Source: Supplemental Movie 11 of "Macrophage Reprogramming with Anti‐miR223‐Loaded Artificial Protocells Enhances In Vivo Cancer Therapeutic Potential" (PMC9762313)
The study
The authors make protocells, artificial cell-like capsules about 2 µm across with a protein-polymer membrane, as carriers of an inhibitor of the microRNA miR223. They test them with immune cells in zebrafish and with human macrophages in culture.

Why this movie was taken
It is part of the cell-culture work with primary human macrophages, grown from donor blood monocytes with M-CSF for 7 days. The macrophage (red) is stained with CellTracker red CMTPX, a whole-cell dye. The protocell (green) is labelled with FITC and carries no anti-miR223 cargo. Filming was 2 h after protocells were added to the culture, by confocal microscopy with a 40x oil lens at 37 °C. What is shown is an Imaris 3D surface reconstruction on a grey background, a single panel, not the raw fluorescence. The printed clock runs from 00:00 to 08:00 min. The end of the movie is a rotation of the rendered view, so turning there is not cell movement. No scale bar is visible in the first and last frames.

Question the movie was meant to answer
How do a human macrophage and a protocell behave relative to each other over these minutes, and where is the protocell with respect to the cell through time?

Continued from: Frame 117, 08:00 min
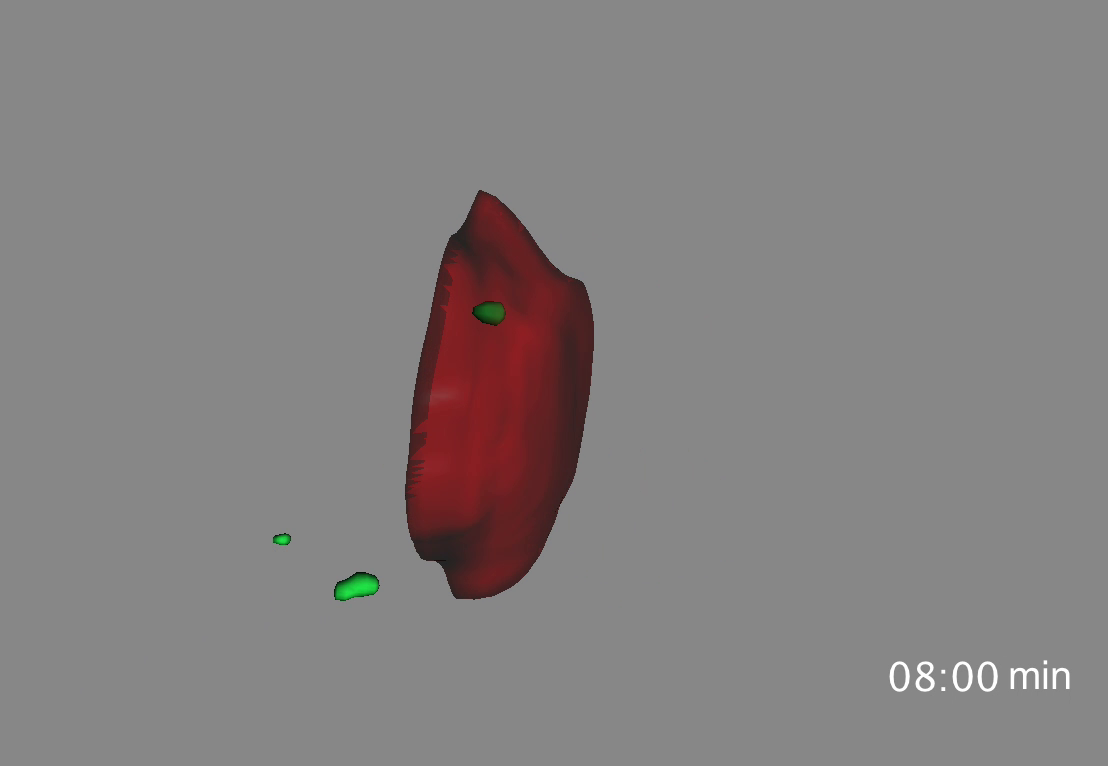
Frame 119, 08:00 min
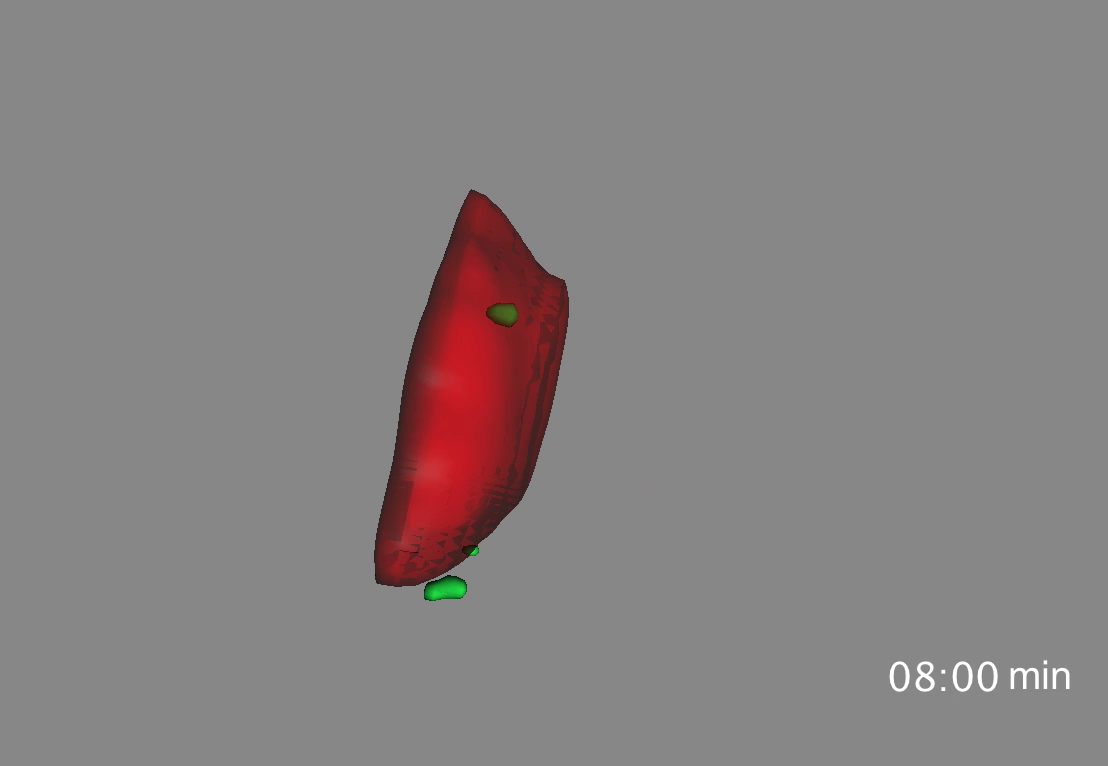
The macrophage still appears to hold the protocell inside its body. The clock remains at 08:00, so the cell's new outline and the movement of the free bodies come from turning the view, not from motility or a second uptake. Parallax is the useful test: the covered protocell shifts from about a third to roughly half of the way across the narrow profile, yet never leaves it. A particle attached to an outer face should approach or cross an edge near side-on, so this supports a position within the cell, probably in a phagosome.

The free FITC bodies instead sweep past the macrophage's lower end and darken where they pass behind it. They were clearly separate moments earlier, so this overlap is not engulfment. It also gives a scale for dimming: the large free body falls to about a quarter of its brightness behind both cell surfaces, whereas the protocell keeps about half, as expected with one surface in front and the particle between the two. Phagosome sealing, acidification and cargo escape remain untested.

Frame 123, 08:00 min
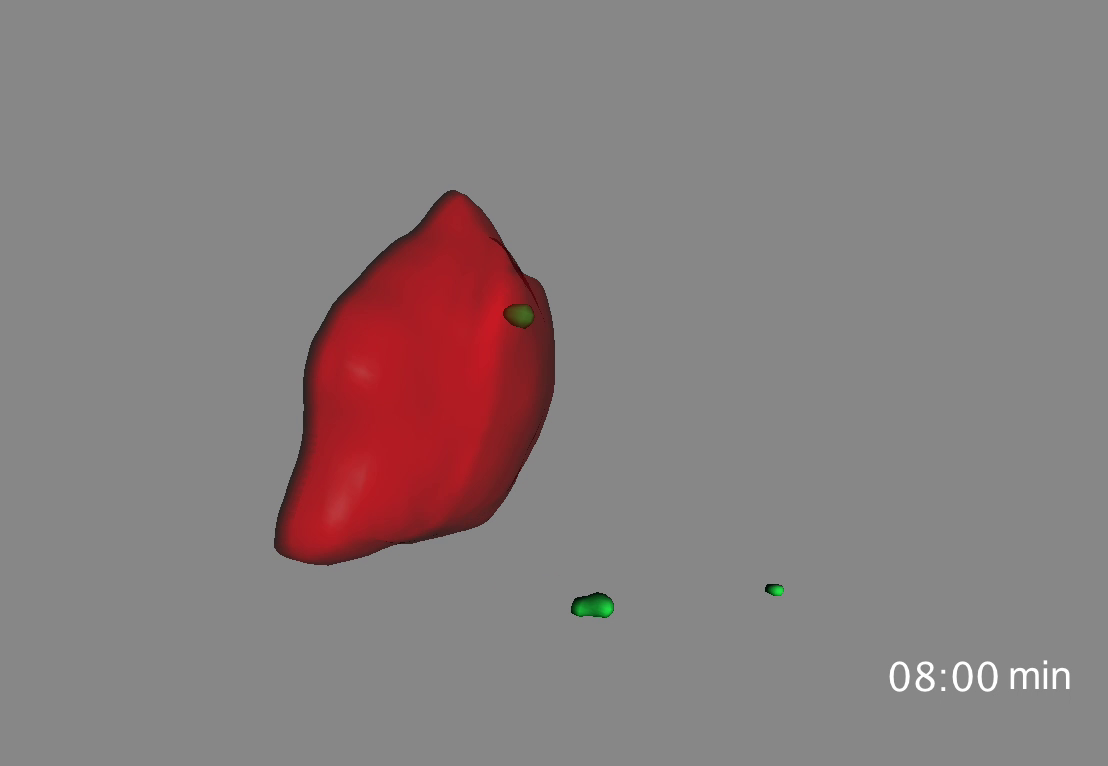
The macrophage most likely encloses the protocell just inside its edge, in what is probably a young, still peripheral phagosome. The clock remains at 08:00, so the cell's broadening comes from the turning view, not spreading. The view has passed side-on and appears to reach the opposite face, yet the protocell still looks dulled by overlying cell surface. A particle stuck to that face should show bare, bright FITC like the free bodies, so cover from both sides favours enclosure over adhesion.

I placed it "well within the cell"; that holds for thickness, but in the plane it lies only about one diameter from the nearest margin. A crease there could be a membrane fold left near the uptake site, though overlapping contours would look alike.

The free FITC bodies emerge from behind the lower end and separate from the cell and each other, confirming that they were not taken up. Membrane sealing remains untested.

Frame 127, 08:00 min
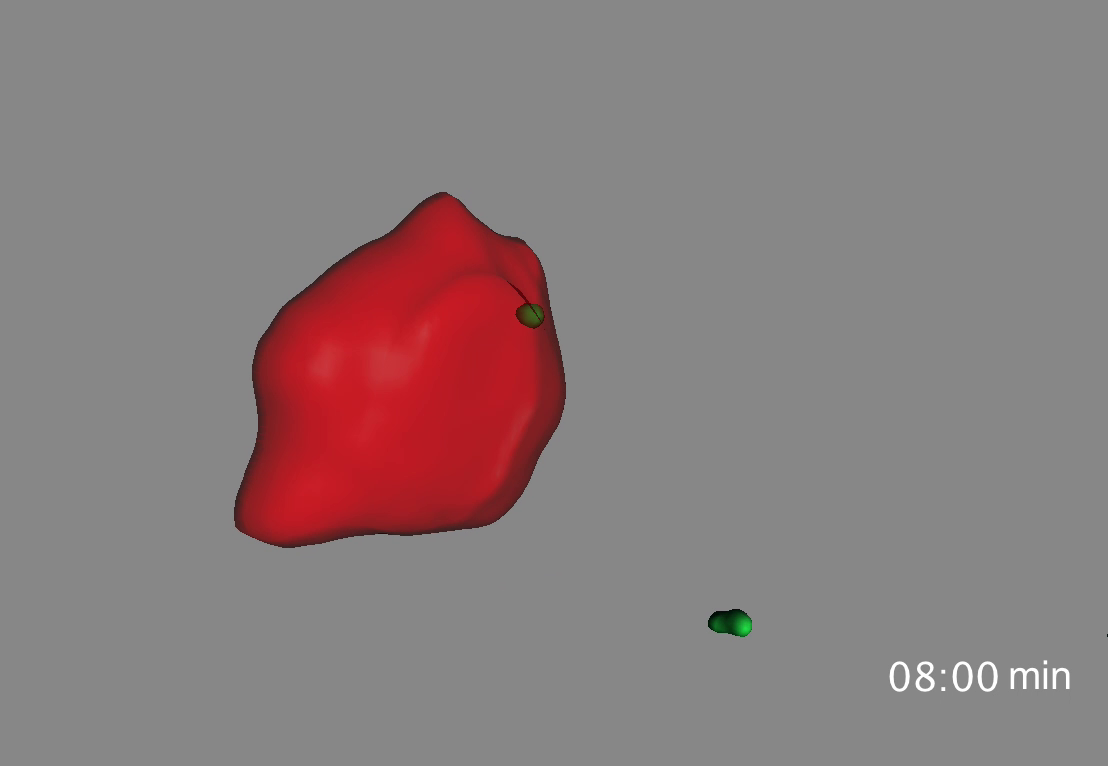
The macrophage still appears to hold the protocell just beneath its edge, now beside a crease in its surface. The clock remains at 08:00, so the cell's broadening and the free FITC bodies' outward shift come from the turning view. The covered protocell stays within the outline and remains dimmed by about half, less than its own diameter from the margin.

The crease follows the shoulder of the thick dome, which is now turning to face us and hides the lower ground between it and the edge. Its dark line runs on across the protocell, so the shoulder lies partly in front of the particle. Two membrane lobes closing around the particle could leave a groove in such a place, but overlap of the dome with the thin edge is the simpler reading.

No bright FITC shows through on this side, so cover from a second side now supports enclosure. A narrow pocket, still open to the medium, could be smoothed away by the rendering; closure would need a membrane marker or quenching of outside FITC to prove.

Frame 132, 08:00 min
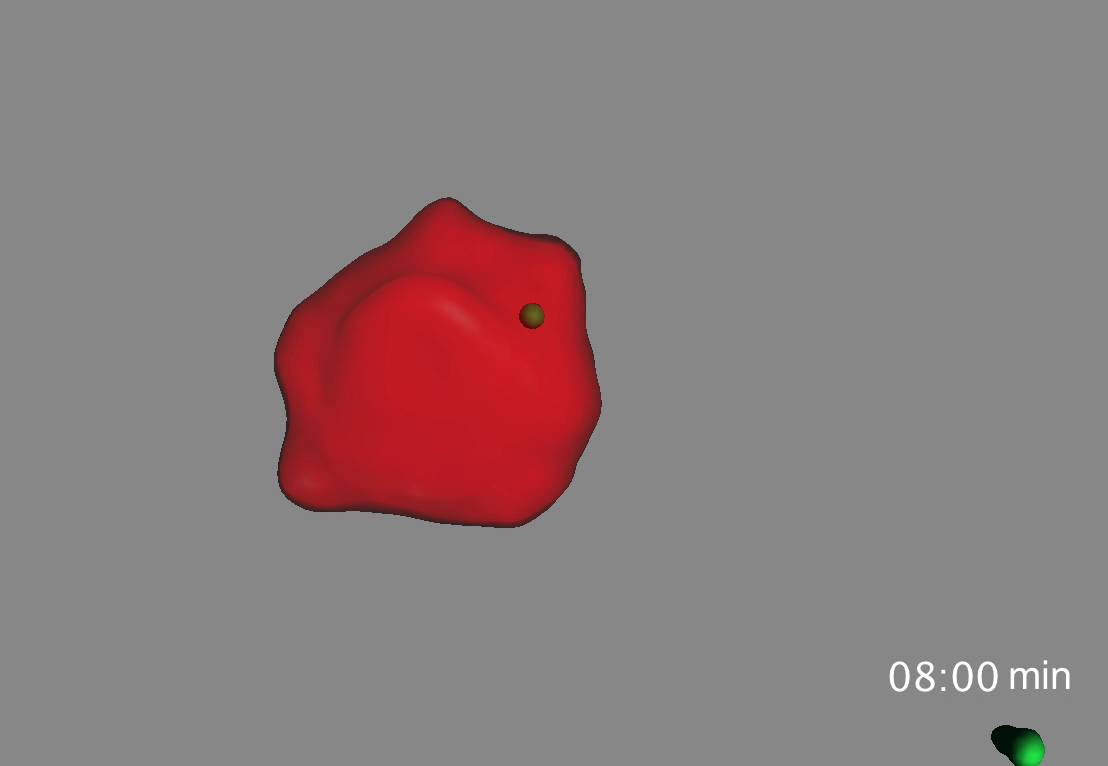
The macrophage and protocell are still fixed at 08:00, and the turning view now favours a covered particle over one wedged in an open groove. The crease fades as we come face-on and a smooth slope replaces it, as expected if it was the shoulder of the thick dome hiding the lower ground behind it.

The macrophage's outline is now the mirror image of the one in the time course, so we see it from behind, with the dome bulging toward us. The protocell lies at the foot of the dome, over the thinner cell edge, and is evenly dimmed by about half, as a young peripheral phagosome would be. It was dimmed by the same amount from the opposite face. One cell surface in front of it from each side places it between the two, which is strong support for enclosure. It now looks round, so its earlier oval shape was probably axial blur rather than squeezing.

Sealing remains untested, because a narrow opening could be lost in the smoothed surface. The free FITC body is still separate.

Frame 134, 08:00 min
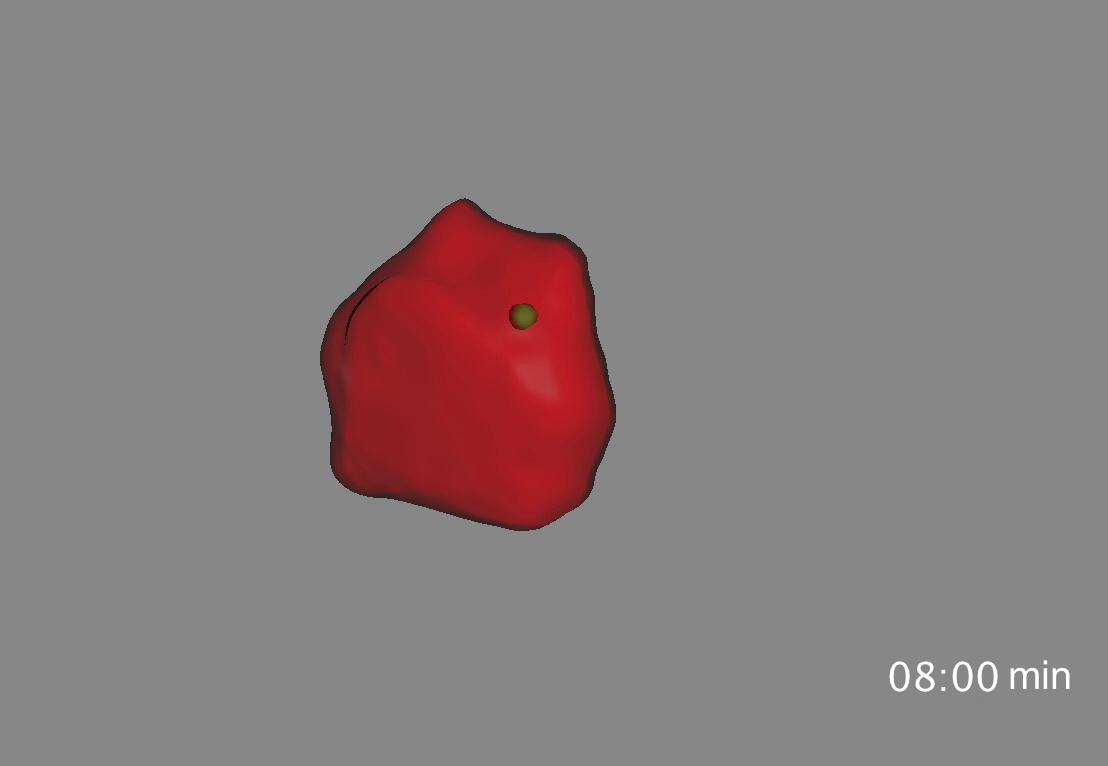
The macrophage still most likely holds the protocell within its thickness, at the foot of the central mound, as a young peripheral phagosome would sit. The clock stays at 08:00, so the cell's narrowing and the loss of the free FITC body from view come from turning, not contraction or clearance.

Parallax adds some depth information: the protocell shifts slightly away from the adjacent margin, which slides the other way, so the particle probably lies nearer this face than that thin edge does. It remains evenly dulled by cell surface, with no bare FITC on this side. Cover alone cannot exclude an unsealed pocket.

A dark crease now opens along the mound's opposite shoulder, far from the protocell, supporting the view that such lines are the mound hiding lower ground. The protocell widens slightly again, consistent with axial blur.

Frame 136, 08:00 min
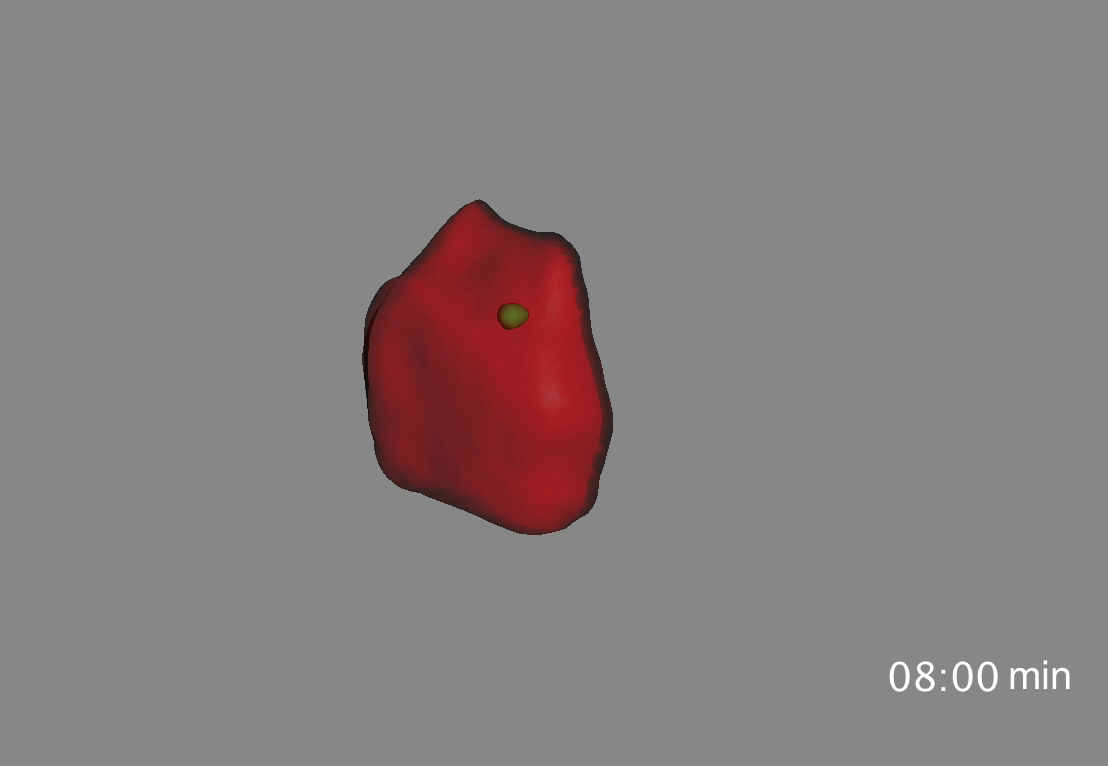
The macrophage still most likely holds the protocell within its thickness, under the slope between the central mound and the thinner edge, where a young phagosome could sit. The clock remains at 08:00, so the cell's narrowing by about a sixth is the view turning, not contraction.

If the protocell and the adjacent margin lay at the same depth, the gap between them should shrink as the cell foreshortens. It barely changes, which supports the earlier reading that the particle lies nearer this face than the margin does. Its FITC stays evenly dulled by cell surface, with no bare cap breaking through, but a narrow opening to the medium could be smoothed away by the rendering. The protocell lengthens again and tapers at one end, more likely axial blur than squeezing by the cell.

The mound's surface shows shallow hollows and ridges in the oblique shading, so it is more likely gently uneven cell surface than a plane cut by the imaged volume.

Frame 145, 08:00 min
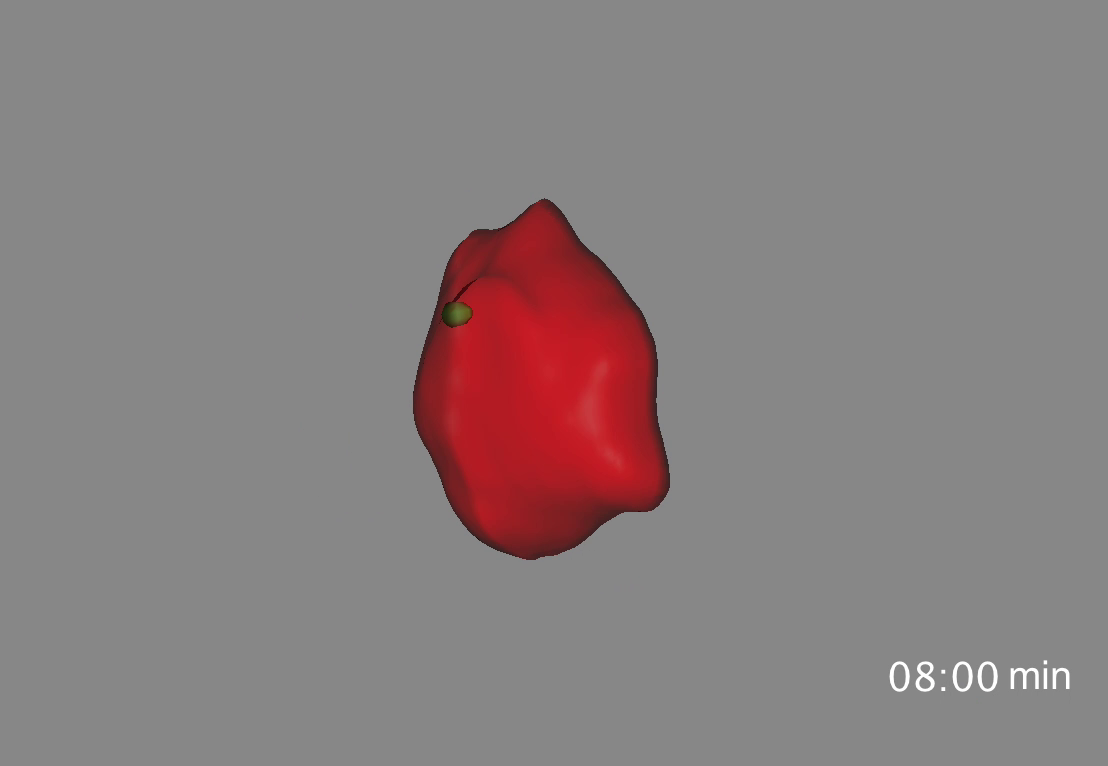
The macrophage most likely encloses the protocell in its peripheral cytoplasm, probably in a young phagosome. The clock is still at 08:00, so the cell's thinning and broadening come from the turning view. Side-on, the protocell lies near the middle of the profile, away from both faces, which argues against a particle adhering to the top or underside; the profile is set by the thicker dome, so the cover over the protocell itself may be thinner. As the original face comes round again, its FITC is still dimmed by about half. It has now been covered to the same degree from the front, the back and both side-on views, as expected of a particle inside the cell.

The protocell now sits close to one margin, where a crease reaches it. That crease slides along the cell as the view turns, which again suggests the edge of a raised shoulder more than a fixed fold, though a narrow opening there cannot be excluded.

One side appears strikingly straight in profile, fitting attachment to the coverslip or truncation by the imaged volume. Sealing, acidification and cargo escape remain untested.

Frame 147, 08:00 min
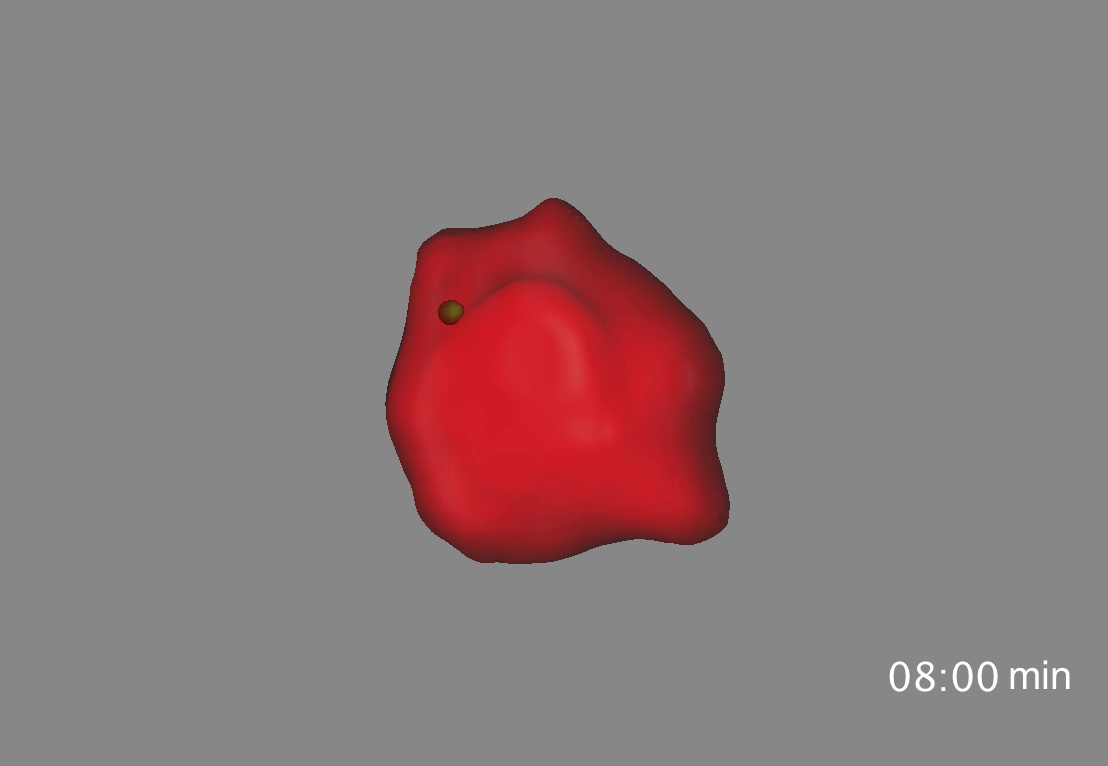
The macrophage most likely still holds the protocell in its peripheral cytoplasm, at the foot of the central dome, probably in a young phagosome. The clock stays at 08:00, so the cell's broadening comes from the view turning back toward face-on, not from spreading. The protocell, which lay almost at the margin in the oblique view, now has its centre about two diameters inside it. The crease that reached it closes into a smooth slope, as expected if the dome's shoulder had been hiding lower ground, so an open cleft beside the particle looks less likely.

The FITC surface dulls a little during the turn; acid quenching cannot explain a change within one time point, so this reflects overlying cell surface and lighting. The protocell also looks round again, consistent with axial blur.

The outline matches the one in the time course again, so this is the original face, with the dome bulging away from us and seen through the cell. The protocell has therefore been seen covered from opposite faces. Sealing is still untested.

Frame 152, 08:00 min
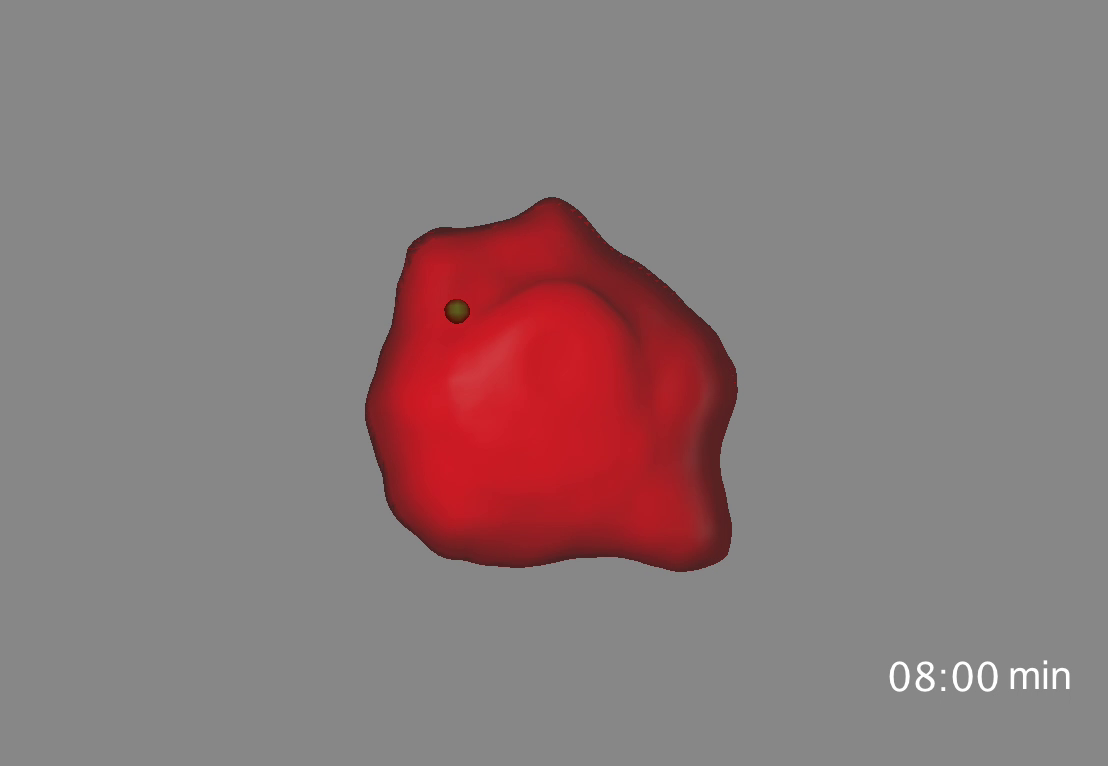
The macrophage most likely still holds the protocell within its thickness, over the thin margin beside the central dome, as a young peripheral phagosome would sit. The clock remains at 08:00, so the cell's broadening is the view turning closer to face-on before it nearly stops, not spreading.

Parallax helps again: the dome's crest slides away from the protocell's side and the adjacent margin slides the other way, while the protocell shifts only slightly with the crest. From this face the dome bulges away from us, so the particle lies at a depth between the dome's far crest and the edge of the flat face nearer us. Its distance from that edge grows by about a third, to more than two protocell diameters, so my "just beneath its edge" depended partly on viewing angle.

The FITC surface stays round and evenly dulled, with no bare cap. Together with the earlier covering and inward movement, and with cover from every angle, this supports uptake, but it cannot show a sealed phagosome, acidification or any route to the cytosol.

